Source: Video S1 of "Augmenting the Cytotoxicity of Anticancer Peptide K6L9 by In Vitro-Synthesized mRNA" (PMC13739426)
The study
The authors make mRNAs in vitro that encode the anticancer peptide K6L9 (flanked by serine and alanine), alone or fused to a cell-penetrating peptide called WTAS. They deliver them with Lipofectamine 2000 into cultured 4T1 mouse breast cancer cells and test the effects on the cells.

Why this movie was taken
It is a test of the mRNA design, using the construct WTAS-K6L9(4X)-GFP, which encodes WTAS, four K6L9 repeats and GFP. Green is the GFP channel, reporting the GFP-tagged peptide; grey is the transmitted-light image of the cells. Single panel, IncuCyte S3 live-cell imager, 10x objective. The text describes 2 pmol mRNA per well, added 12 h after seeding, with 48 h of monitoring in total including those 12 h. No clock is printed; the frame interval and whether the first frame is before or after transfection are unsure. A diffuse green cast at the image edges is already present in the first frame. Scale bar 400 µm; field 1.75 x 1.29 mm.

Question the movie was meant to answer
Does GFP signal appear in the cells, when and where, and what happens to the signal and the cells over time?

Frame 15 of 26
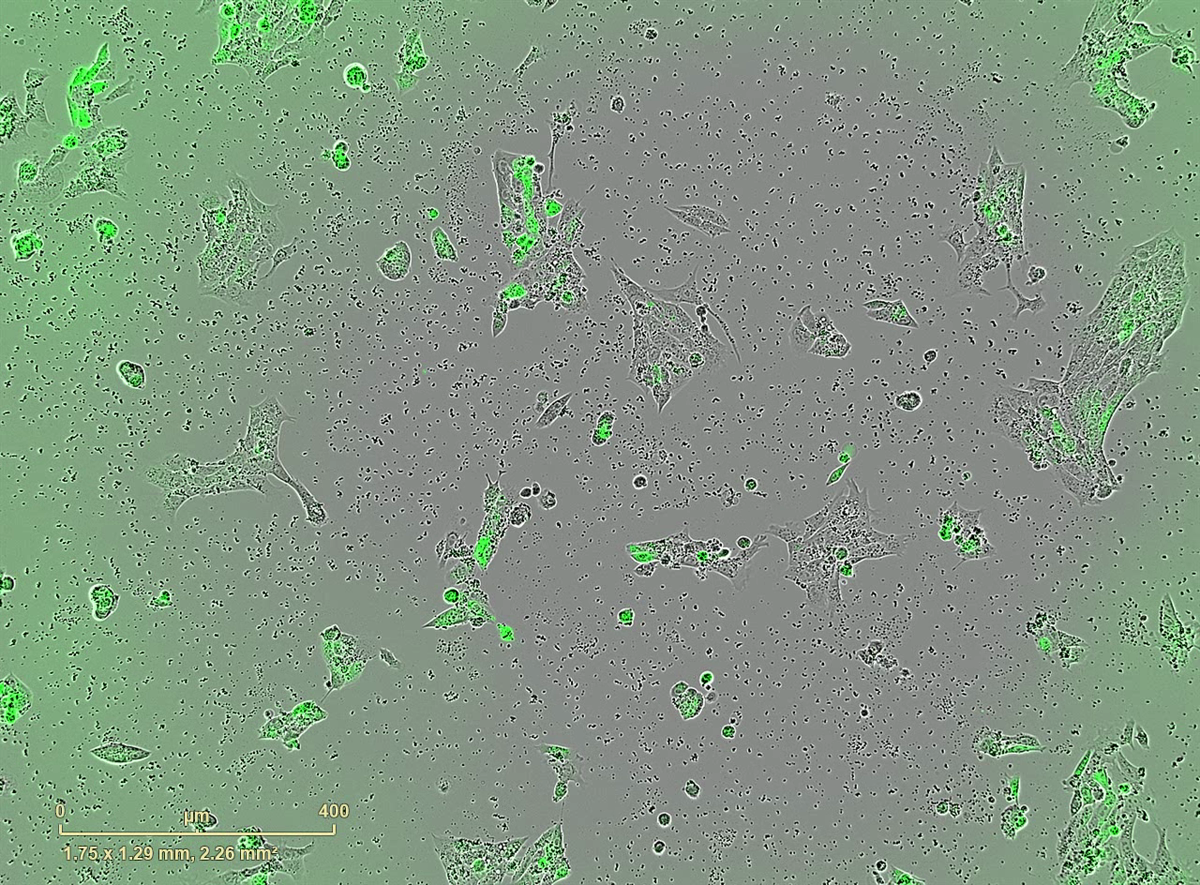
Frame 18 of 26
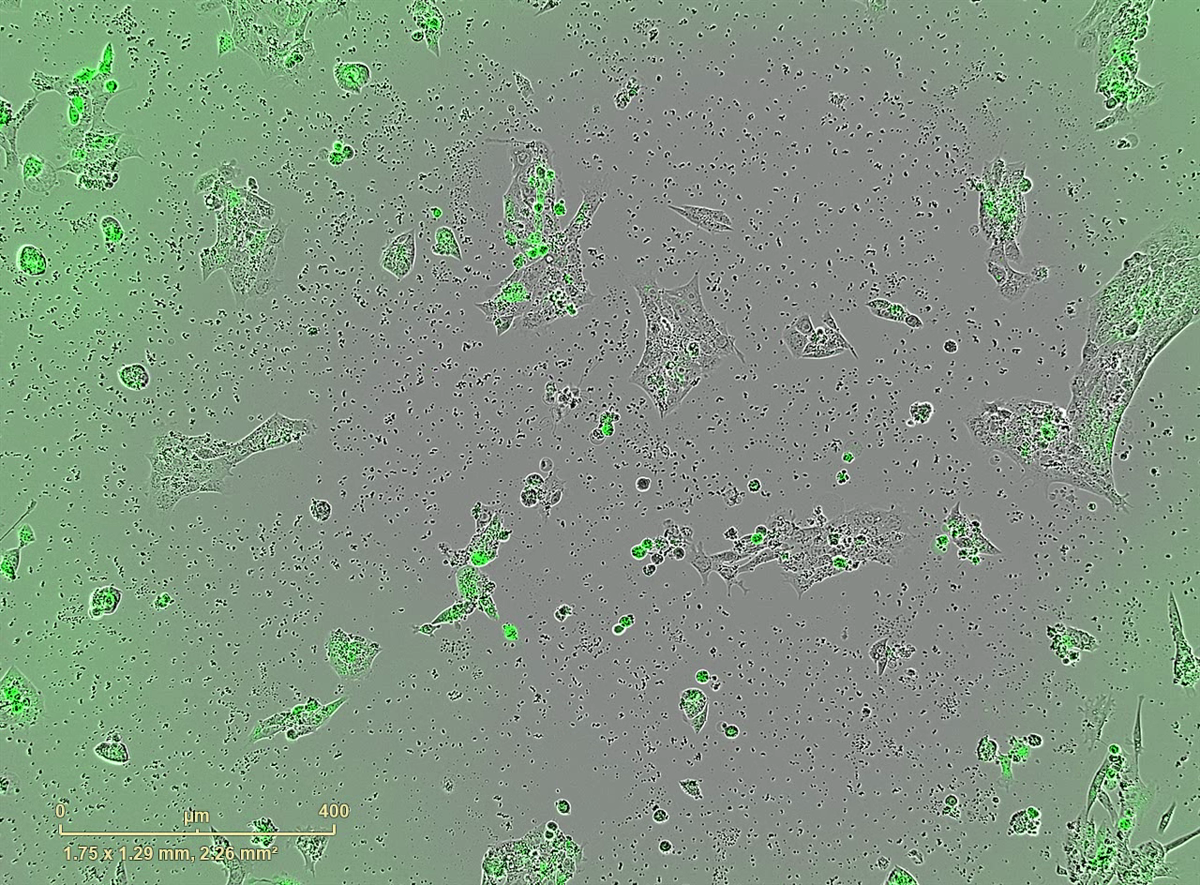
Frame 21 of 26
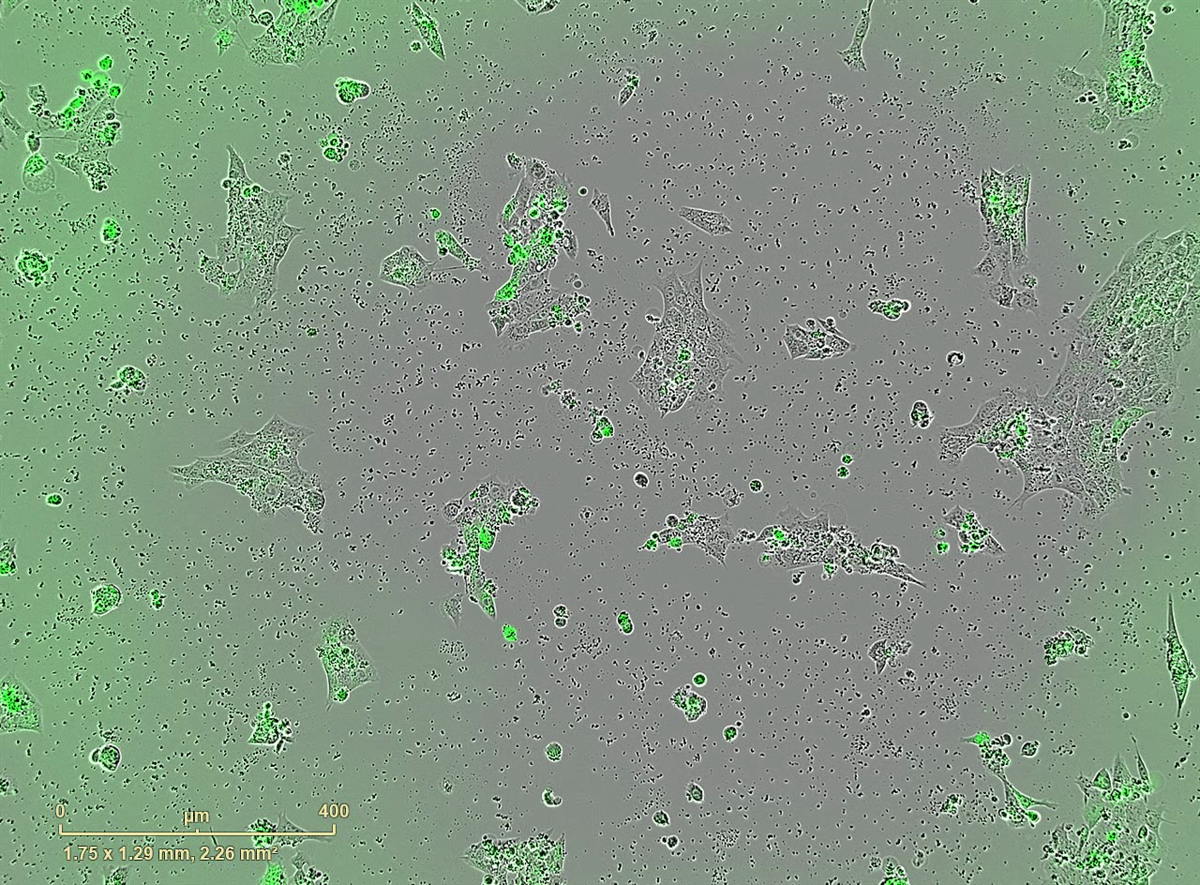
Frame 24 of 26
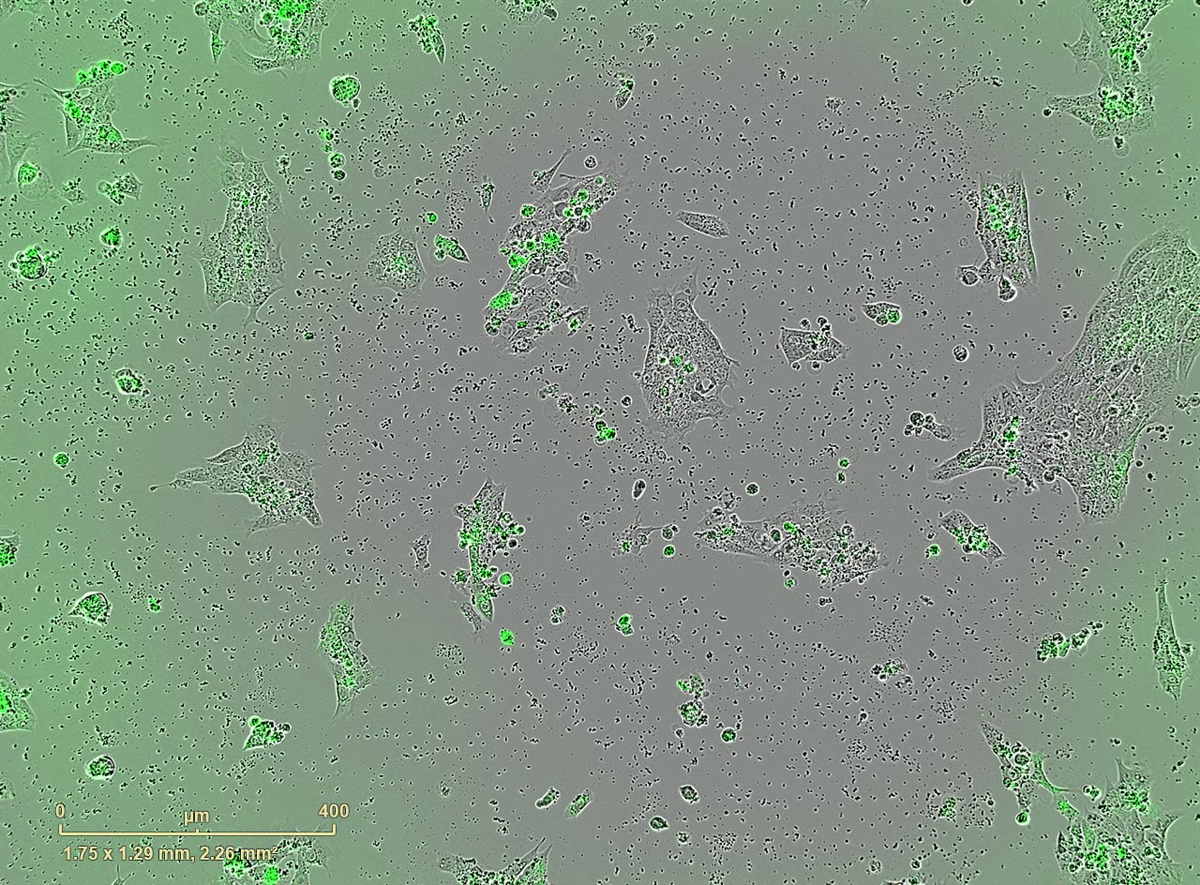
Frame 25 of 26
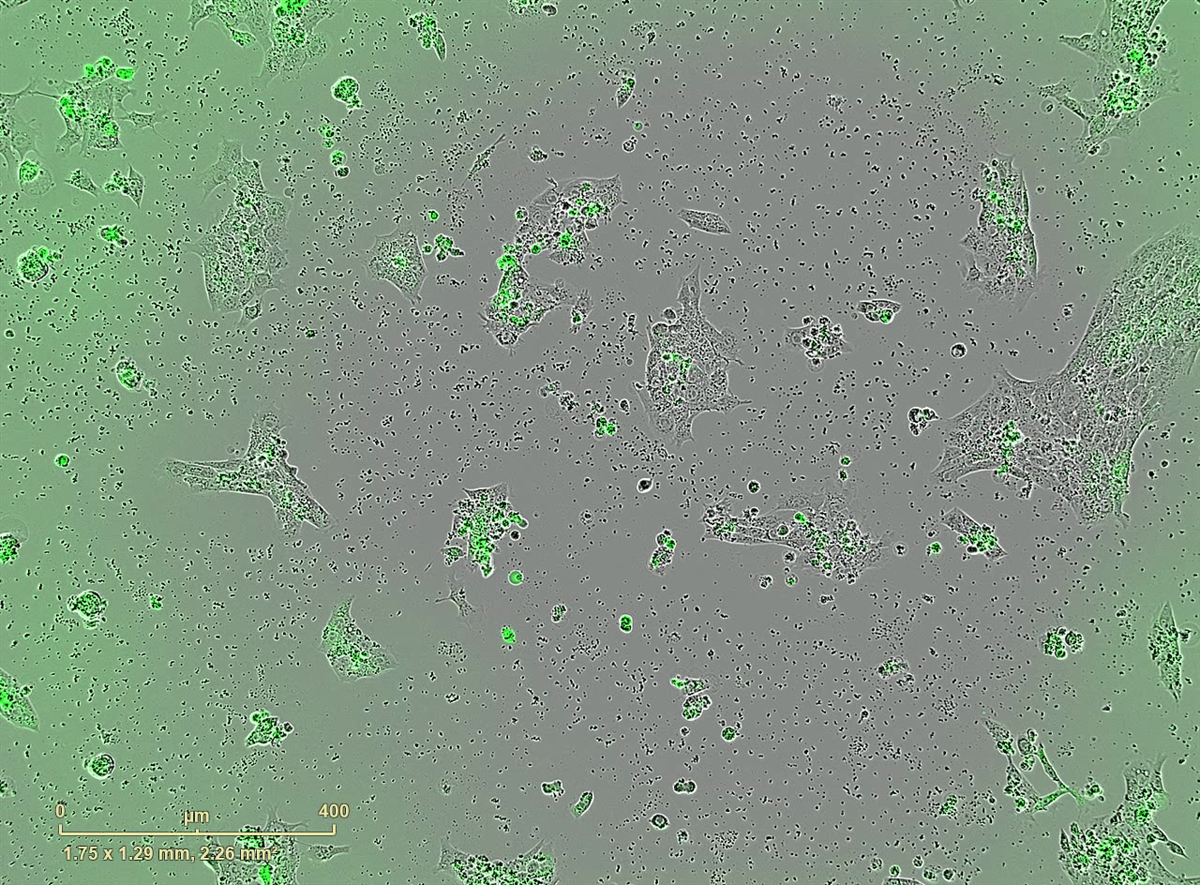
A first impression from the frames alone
GFP becomes concentrated in round bodies on or beside spread, dim epithelial layers. Seen: at late frames the broad parts of these islands are dim, while remaining GFP sits mostly in small round or granular bodies at edges or on top. The left arm of the right-hand sheet becomes spotted while its upper part stays spread. Inference: expressers may be segregated or extruded by less burdened neighbours, as in cell competition. Apoptotic extrusion from epithelia is well known, but this movie does not show its steps. Thickness alone also makes round cells look brighter.

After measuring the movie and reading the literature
Fading glow breaks into spots on islands
As the green signal fades it breaks into spots and rounded bodies on some cell islands, but a bright group in the largest sheet simply stays flat, and 10 of 11 lone glowing cells end up round or lobed although most have no island beside them, so the movie does not show neighbours pushing glowing cells out.

The first reader saw late islands that look dim, with remaining green in round or granular bodies, and suggested extrusion of expressers by healthier neighbours. The tests that would decide cause, a GFP-only movie, a death marker or a 3D view, do not exist here, and my attempt at an isolated GFP-negative control returned mostly debris.

The picture is partly real. All three named places show green round or granular bodies by frames 18-25, and an unnamed upper island does too. In the sheet, however, only one of three GFP groups breaks into spots; the right-edge group stays flat and attached, and the upper group turns granular within a spread region. I could not measure what fraction of GFP lies in round bodies, because both detectors miss bodies in clusters. The signal does become finer-grained, but so does the signal of the flat right-edge cells, and the strand was already fine-grained early. The brightest-tenth share falls or is flat, so there is no true concentration.

The nearest in-movie test of competition is a cell without neighbours. Of 11 isolated expressers, 10 are round, lobed or fragmented at frame 25 and one weak expresser spreads flat. Only four of the ten clearly went from elongated or polygonal to rounded with no island touching them; most others were compact already. That is a small, unblinded count, but it shows that neighbours are not required. Conversely, GFP is not required: 4 of 8 detected strand bodies at frame 18 are GFP-poor.

I favour fading of a transient reporter plus rounding and death of some cells (about 70%). Several measurements do not help it: flat cells do not clearly fade faster than round ones, some rounded cells persist and move, and one rounded green pair at the strand tip may have spread again (identity inferred). Shedding of dying cells from islands may contribute, as at the island in frames 14-18, but its steps are not resolved. Competition stays possible for single bodies only.

The paper reports GFP timing, lower viability, and caspase activation for its constructs; Figure S2 shows the count peaking at 18 h and falling. It does not describe rounding or segregation. Its Discussion says GFP increases over 48 h in this video, whereas the file's bright signal declines after mid-movie. Extrusion from epithelia is well described elsewhere with the markers and mosaics missing here. What remains new is a description only.

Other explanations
Likelihoods are for each as a material part of the pattern, and overlap.
1) Cell competition, expressers ejected by low-expressing neighbours, about 5%: for, green bodies on dim layers at left arm, strand, island and upper island; against, 4 isolated expressers rounded without island contact, GFP-poor bodies occur too, one bright sheet group stays integrated, and no extrusion step is resolved in 0 of the islands viewed closely.
2) Ordinary apoptotic extrusion or shedding from islands, without competition, about 30%: for, bodies separate from the island in frames 14-18 and the paper reports caspase 3/7 activation for its GFP-free constructs; against, no junction or death marker, frames too sparse.
3) Uptake of green debris by neighbours, about 10%: granular green inside flat regions; a 2D image cannot place it inside or on top.
4) Display effect only, about 10%: the overlay is saturated and the fine-scale index rises even in flat cells; against, discrete green round bodies are visible by eye.
5) Reversible rounding, for example division, about 10%: a rounded green pair at the strand tip at frame 18 appears spread at 19-20 (identity inferred, 1 case).

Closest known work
PMC13739426 (opened): same experiment; reports GFP rise and fall and toxicity; differs in giving no GFP distribution by cell shape. Nearest on the proposed mechanism, PMC12752489 (opened, passages): mammary epithelial cells expressing Ras(Q61L) are extruded from wild-type monolayers; its introduction states that extrusion fails when all cells are transformed. It has the mosaic test missing here, with a different driver. PMC7810754 (opened, passages): apoptotic extrusion in MDCK monolayers by neighbour lamellipodia and purse-strings, with actin and caspase markers. PMC7080752, PMC6018119 (abstracts only): RasV12 apical extrusion. PMC5712531 (abstract only): apoptotic clearance by non-professional phagocytes. Left as new: only the description that fading GFP becomes spotty on some 4T1 islands. Six searches found no report of it in 4T1 with mRNA-encoded peptide.

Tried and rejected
Strict round-body detector: missed most visible bodies. Template detector: undercounts clusters, so no GFP fraction is claimed. Fine-scale share as a marker of round bodies: also rises in integrated flat cells, so rejected as specific evidence. Differential fading of flat versus round cells: losses overlap and early frames saturate, so not claimed. Automatic GFP-negative isolated-cell control: of 56 objects selected, the 24 shown were mostly debris or parts of islands. Automatic cell tracking was not attempted because cells move and change shape too much between frames.

